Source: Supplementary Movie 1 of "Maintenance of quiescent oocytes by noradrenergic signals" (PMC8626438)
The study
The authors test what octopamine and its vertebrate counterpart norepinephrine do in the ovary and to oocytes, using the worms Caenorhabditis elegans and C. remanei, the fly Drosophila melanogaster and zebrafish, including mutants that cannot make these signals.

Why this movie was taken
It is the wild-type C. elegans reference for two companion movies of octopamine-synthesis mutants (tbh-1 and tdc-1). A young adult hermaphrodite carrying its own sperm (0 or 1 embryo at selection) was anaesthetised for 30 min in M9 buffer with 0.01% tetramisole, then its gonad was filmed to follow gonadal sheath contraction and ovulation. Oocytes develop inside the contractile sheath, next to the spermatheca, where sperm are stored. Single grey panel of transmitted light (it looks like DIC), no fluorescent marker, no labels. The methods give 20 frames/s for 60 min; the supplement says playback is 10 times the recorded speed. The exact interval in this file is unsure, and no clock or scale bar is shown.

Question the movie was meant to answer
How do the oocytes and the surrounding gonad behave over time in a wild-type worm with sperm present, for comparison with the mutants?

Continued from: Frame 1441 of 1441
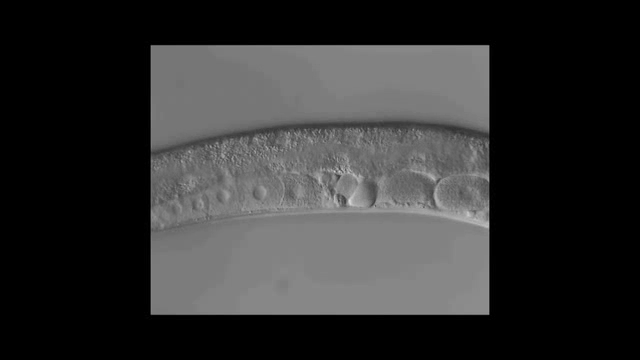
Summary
In *C. elegans*, oocytes arrested in meiotic prophase queue in single file toward the spermatheca. Sperm signals mature the most proximal (-1) oocyte, and contractile sheath and spermatheca then ovulate it. Times assume the file spans 60 minutes. The first -1 oocyte waited about 12 minutes under a weakly contracting sheath. Its nucleus was then lost to view (about 12–14 minutes), sheath motion strengthened (from about 14 minutes, frame 340), and the cell rounded (from 15–17 minutes). It entered the spermatheca at 26–27 minutes (frames 616–643). The spermatheca then constricted, mostly within 40 s, and the egg was in the uterus by 29 minutes (frame 694). The sheath fell quiet within a few minutes. The next oocyte moved up, kept its nucleus and did not ovulate in the remaining 31 minutes.

Meanwhile, an older embryo's maternal pronucleus migrated slowly from about 32 minutes, then fast, meeting the paternal one near the presumptive posterior at about 41 minutes. The pair then centred slowly, and its border disappeared near the end. After about 53 minutes, clear compartments enlarged beside the spermatheca while the newer egg shifted away.

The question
With sperm present, the wild-type ovary matures and ovulates one oocyte at a time: rounding (by frame 460), entry (616–643), exit and refolding of the spermatheca (694), then a waiting phase (742–1441). The oocytes behind it stayed nucleated and in line.

Sheath behaviour can be read from the oocytes it wraps. The oocyte behind the ovulating one jogs faintly at first, about three times more from frame 340, and five times more at frames 520–600; it swings strongly again after entry and is nearly still from about frame 780, while the intestine hardly moves. Both companion movies (*tbh-1*, *tdc-1*) show a similar burst before ovulation and quiet afterwards, so neither mutant lacks it, but one animal each cannot compare strength. The frames are too far apart to count contractions, one ovulation gives no rate, and tetramisole may alter muscle activity. The frame interval is uncertain: played at ordinary speed, the stated tenfold acceleration would mean about 8–10 minutes in all, which would make the fast pronuclear phase and the spermathecal passage implausibly brief.

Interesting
First, centration took most of the 18 minutes after meeting (frames 1000–1441): the pair went from about 80% to 55% of embryo length from the anterior end, mostly after frame 1260. Centration usually takes hundreds of seconds (PMC5838244), so anaesthesia, low oxygen or compression may have slowed it, or the true span may be under 60 minutes. The movement is fairly secure, although the posterior tip leaves view; the cause is a guess. Film tubulin and histone reporters with and without tetramisole, with a clock.

Second, smooth compartments swelled beside the spermatheca late on (frames 1276–1441) as the egg was displaced. In both companion movies the egg also retreats from the spermatheca late, so this is probably not genotype-specific. Fluid-filled uterine lumen, or swollen valve or spermathecal cells after long immersion, could explain it. Membrane markers, a luminal tracer and different buffer osmolarities would distinguish these.

Third, the egg cleared the spermatheca about two minutes after its entrance closed, and was already pinched across the valve within seconds. Elsewhere, entry and fertilisation take about 5 minutes (PMC7340503), or the valve opens only after about 6 (PMC3650001). Early valve opening might limit time for fertilisation or shell formation. Confidence is low, given one event and uncertain timing. Film spermathecal calcium and labelled sperm at a known interval, then follow the egg's development.

